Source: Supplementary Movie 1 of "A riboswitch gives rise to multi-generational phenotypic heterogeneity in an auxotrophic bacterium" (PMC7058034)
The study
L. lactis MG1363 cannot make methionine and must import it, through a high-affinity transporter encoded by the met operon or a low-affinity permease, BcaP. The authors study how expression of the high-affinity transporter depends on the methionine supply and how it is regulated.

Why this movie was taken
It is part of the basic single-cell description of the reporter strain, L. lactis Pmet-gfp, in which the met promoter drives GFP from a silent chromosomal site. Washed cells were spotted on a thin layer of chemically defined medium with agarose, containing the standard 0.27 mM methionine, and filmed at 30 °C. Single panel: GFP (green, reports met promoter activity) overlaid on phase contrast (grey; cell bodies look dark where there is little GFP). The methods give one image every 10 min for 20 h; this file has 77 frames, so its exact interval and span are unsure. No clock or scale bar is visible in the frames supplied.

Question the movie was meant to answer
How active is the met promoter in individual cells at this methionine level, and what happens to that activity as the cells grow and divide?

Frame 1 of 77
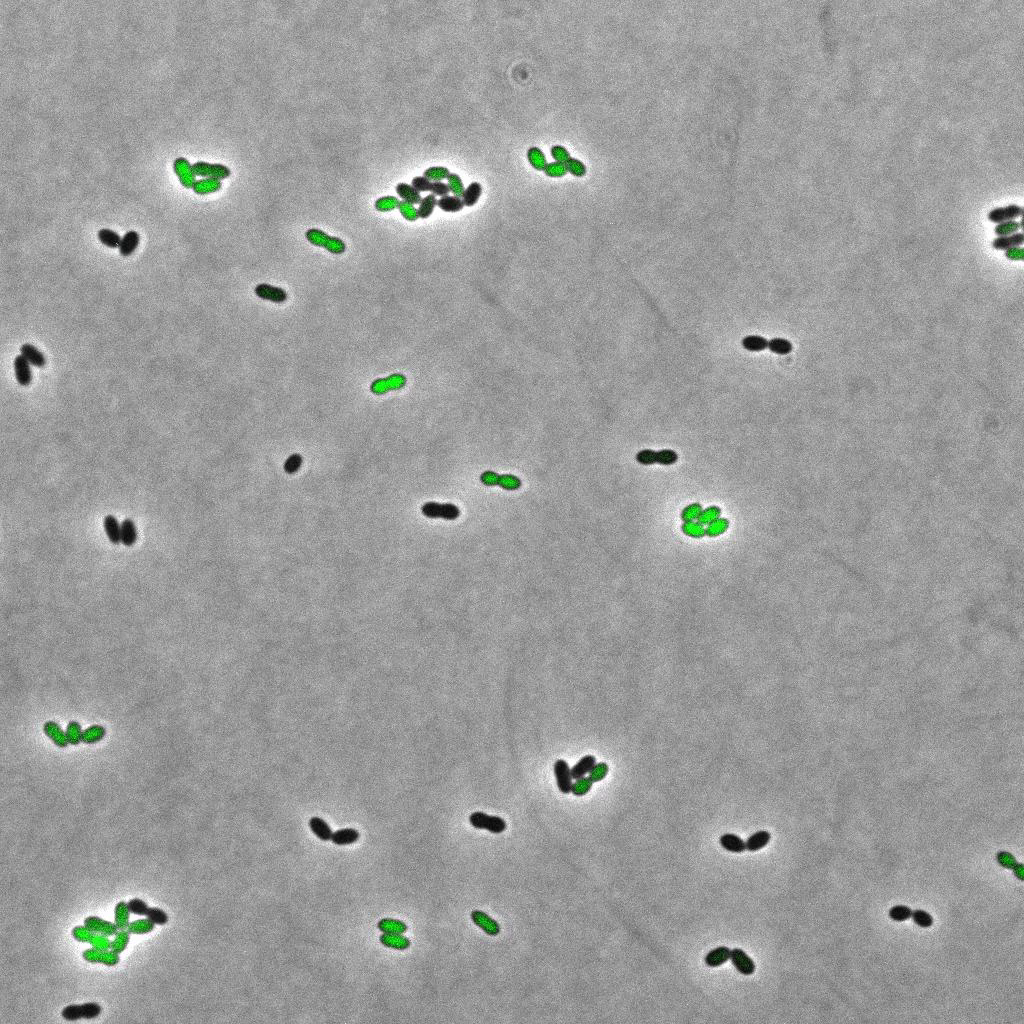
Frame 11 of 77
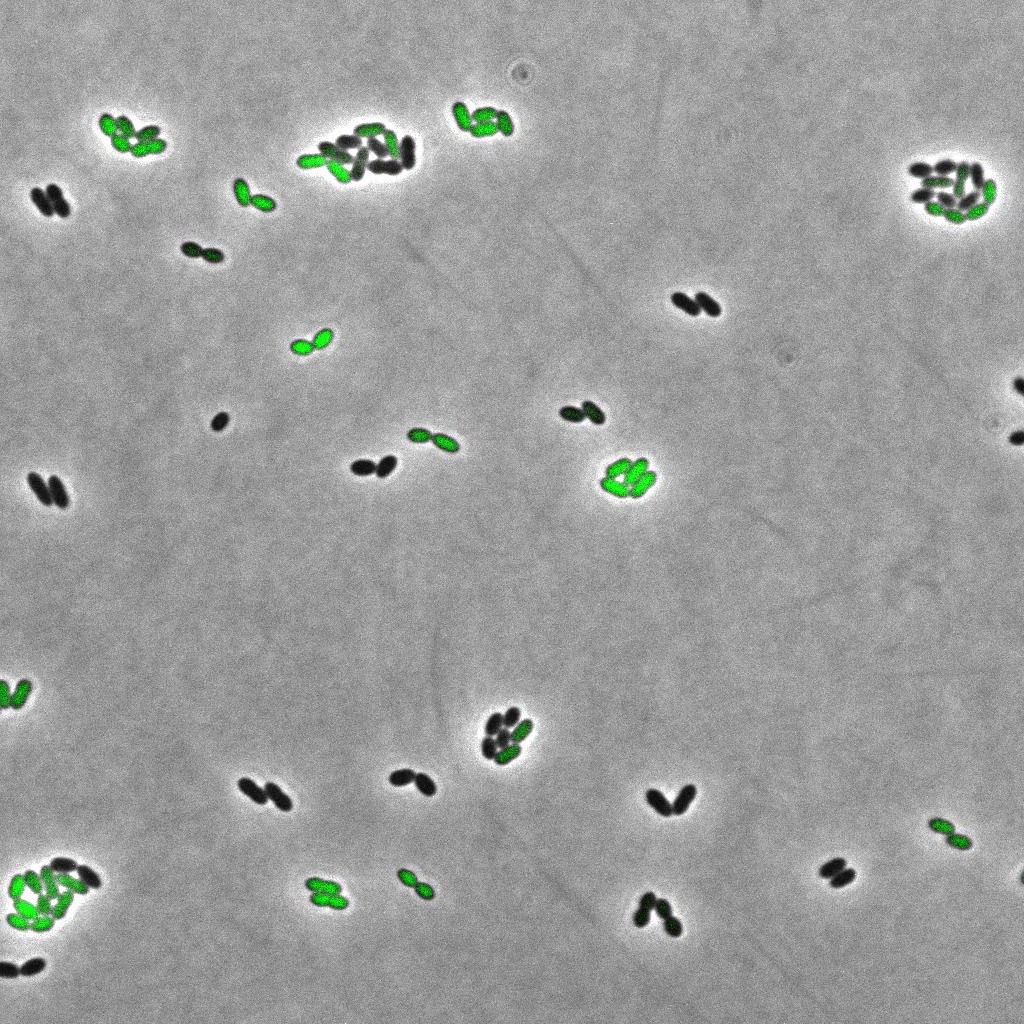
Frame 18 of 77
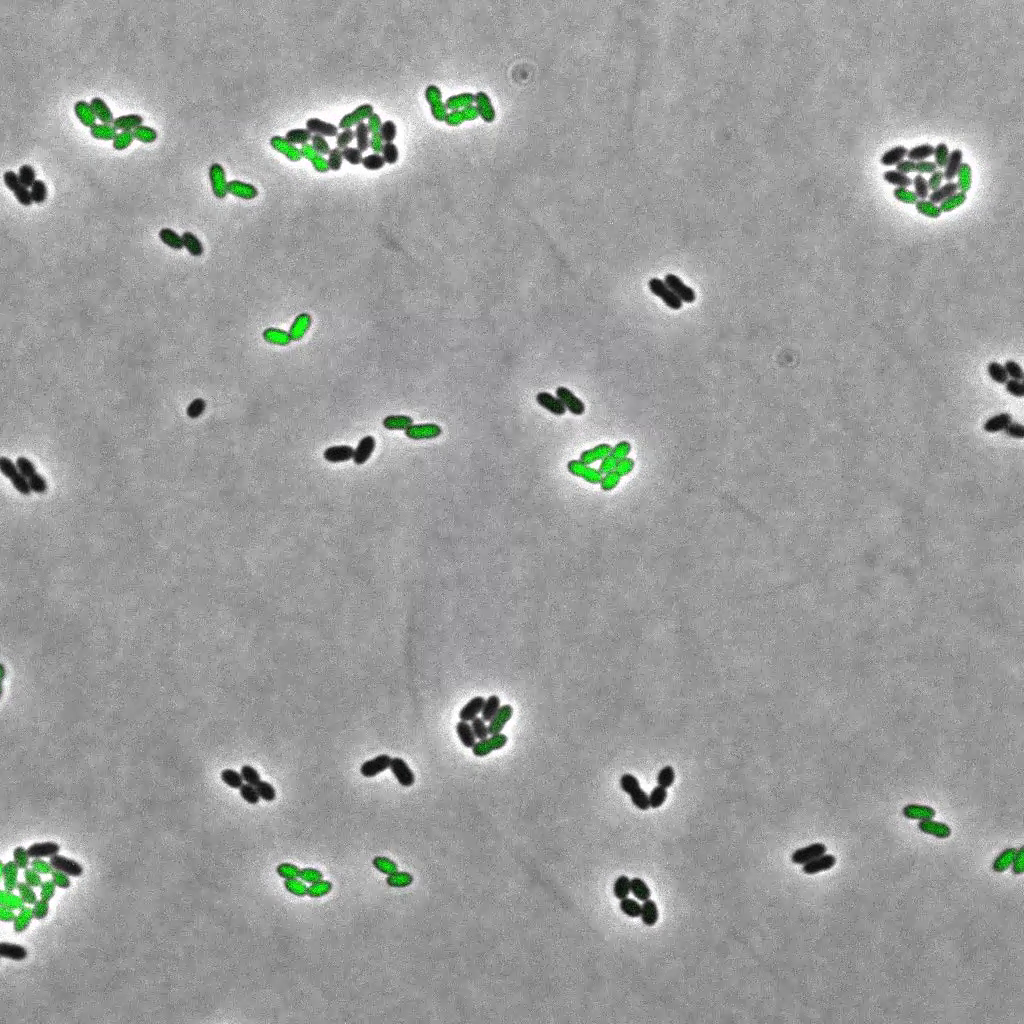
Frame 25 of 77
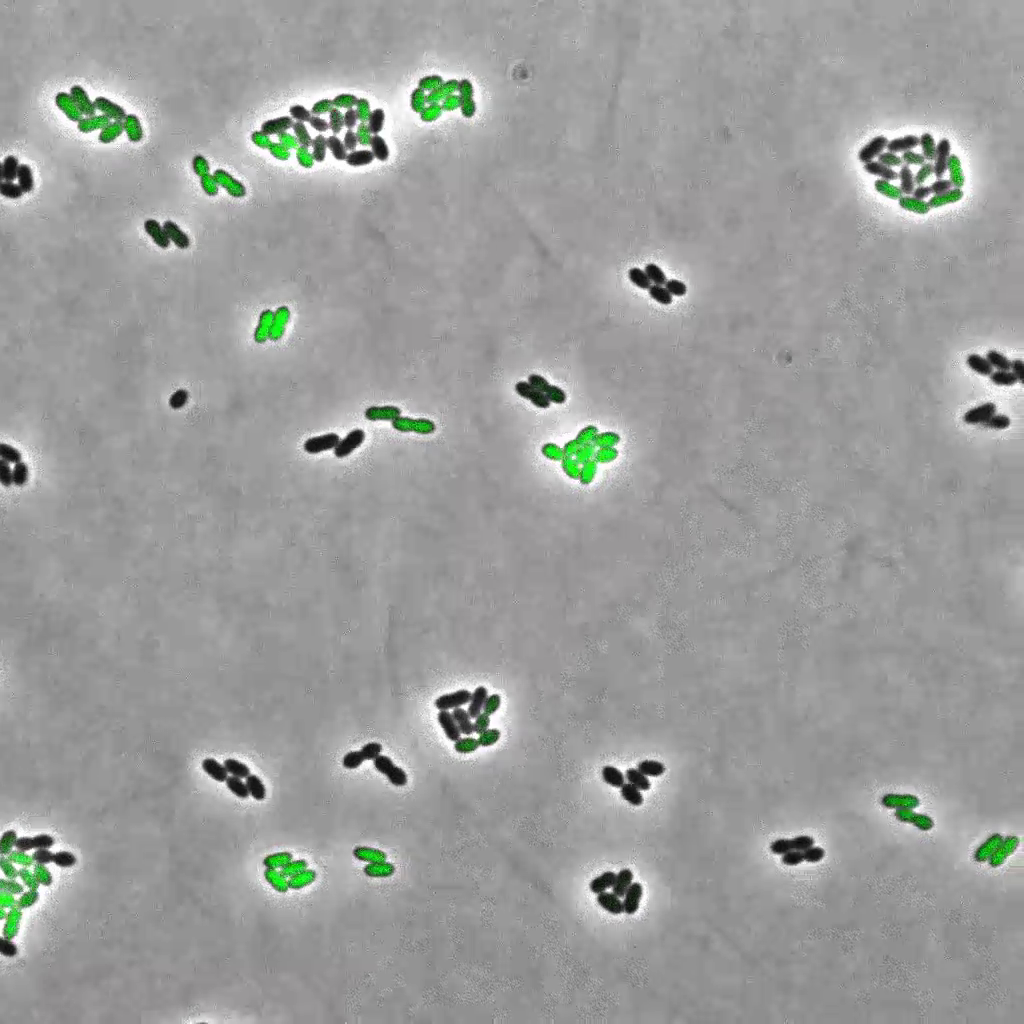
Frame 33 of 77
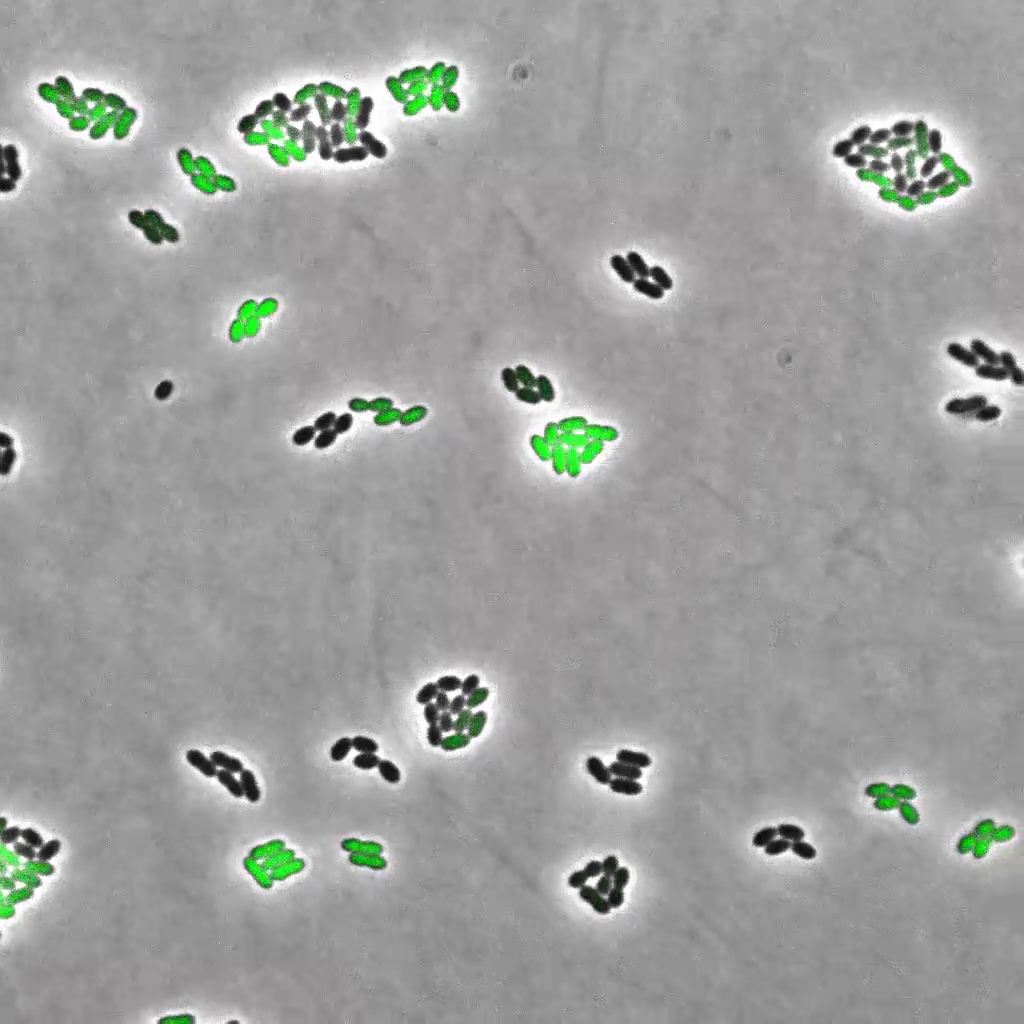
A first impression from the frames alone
All-positive families start as multi-cell clusters as well as pairs, whereas all-negative families start as pairs or a single cell. Seen: at frame 1 several purely GFP-positive groups have about four or more cells (brightest microcolony, left-edge row, two upper groups, lower side-by-side group). The clearly all-negative groups in view are essentially pairs or one single cell. Every larger cluster contains expressers. The notes do not explain this association. Inference: cells in the active state may separate less completely, stick together more, or have divided more recently before spotting. Cluster size could also reflect growth history, with methionine state and chaining both depending on it. The sample is one field, and mixed clusters contain a positive by chance more often, so all-positive versus all-negative groups are the fair comparison.

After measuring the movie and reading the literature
Glowing bacteria start in bigger clumps, perhaps chance
In one field, 4 of 10 all-glowing groups but none of 11 all-dark groups started with three or more cells, yet dark cells also sit in mixed clumps and only one of three other fields agrees, so a link between the methionine importer and clumping is unproven.

The tests that would decide this (gentle dispersal, chain length of sorted cells, many first-frame fields with raw GFP) cannot be run from these movies. What can be counted is a modest pattern that repeats in one of three other fields.

At frame 1 of Movie 1, 4 of 10 all-positive groups and 0 of 11 all-negative groups have three or more cells; there are also three dim pairs and four mixed clusters. The fifth large positive group named by the first reader is a pair. The contrast gives p=0.035, moving between 0.02 and 0.10 with the handling of dim and edge cases, and it was chosen after looking. Scored by area with a cut low enough to admit long pairs, it vanishes (6/10 v 6/12).

Dark cells are not loners: they occur in all four mixed clusters of the same frame. Movie 2 repeats the direction (6/41 v 1/63, p=0.014). Movie 3 does not (4/22 v 5/30), and Movie 7 points the other way without significance (2/5 v 7/10). Pooling these three, without the field that suggested the idea, gives an odds ratio of 1.7 (p=0.24), and 1.4 (p=0.49) at a higher cut. Against my sceptical reading, the lower cut gives 2.9 (p=0.015), and the pooled sign is positive throughout. Rank tests of group area in Movies 2 and 3 are null. Scoring in those fields suffers from weak, smeared green and poor focus. Movie 4 repeats Movie 2's field.

A head start in growth is not supported. During the movie, six negative families double as fast as nine positive ones or slightly faster (0.0494 v 0.0461 doublings per retained frame, p=0.05). The paper's small GFP+ advantage concerns colonies at 0.025 mM. Growth before frame 1 was not filmed.

The simplest account, inferred rather than shown, is that the inherited state makes unseparated groups uniform, and the four in view happened to be positive. A weak link between transporter state and cell separation remains possible, at about one in five.

No comparison of clump size with GFP state appeared in the text passages, Figs 1 and 3, or supplementary material examined. The nearest opened papers beyond the source concern autolysins that set chain length in L. lactis and an S. suis methionine-transporter mutant with more, not less, biofilm. What is left as new is only the count.

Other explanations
1. Positive cells separate less completely or stick more (about 20%). For: Movies 1 and 2 agree; Movies 1+2+3 at cut 2.9 OR 4.0, p=0.003, including the discovery field. Against: dark cells occur in all 4 mixed clumps of Movie 1; Movies 3 and 7 do not agree. Decisive test (dispersal, raw-GFP counts) cannot be run here.
2. Positive cells grew more on the pad before frame 1 (about 5%). For: growth is already under way at frame 1; the paper reports larger GFP+ colonies at 0.025 mM. Against: here, at 0.27 mM, negative families grow as fast or slightly faster. Growth before frame 1 itself was not seen.
3. Detection and viability bias (about 15% as main cause). For: in Movies 2 and 3 green is weak, block-compressed and smears over neighbours; GFP looks poor at the out-of-focus right of Movie 3; many dark singles in Movie 2 appear not to grow (by eye, not counted). Against: Movie 1 has high contrast, dim pairs are resolved and only one dark cell fails to grow.
4. State-blind aggregation on washing or spotting (compatible with the best explanation). For: two-state clumps exist in every wild-type field opened. Against: uniform four-cell groups look like sister cells.

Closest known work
Nearest opened: PMC7058034 (source): same strain and movies, stable inheritance of the two states, slight GFP+ colony growth advantage at 0.025 mM. Left as new: only the frame-1 count of clump size by state, 4/10 v 0/11.
PMC3738550 (opened, passages): loss of AcmD on top of AcmA lengthens chains and increases sedimentation in L. lactis; a mutational route to incomplete separation, no methionine state.
PMC12063423 (opened, abstract and biofilm passages): loss of the Streptococcus suis methionine-binding protein MetQ increases biofilm; opposite direction and population level.
Seen only as search results: PMC6282208 (B. subtilis cell-by-cell choice between biofilm and motility) and PMC13277317 (sigma-D, autolysins and chaining in B. subtilis).
None of the five searches returned a report linking Lactococcus met expression with chain or clump size.

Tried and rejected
Faster growth of positive families: not supported by growth during the movie; growth before frame 1 is unseen. First tracking pass jumped between families in drifting frames; replaced by a check. Watershed counts split and merged cells, so Movie 1 was counted by eye and the other fields scored by area at three cuts. Scoring run a check stopped with an error after its first line and is superseded by a check. Rank tests in Movies 2 and 3 were null (p=0.14, 0.19). Movie 4 dropped as the same field as Movie 2.

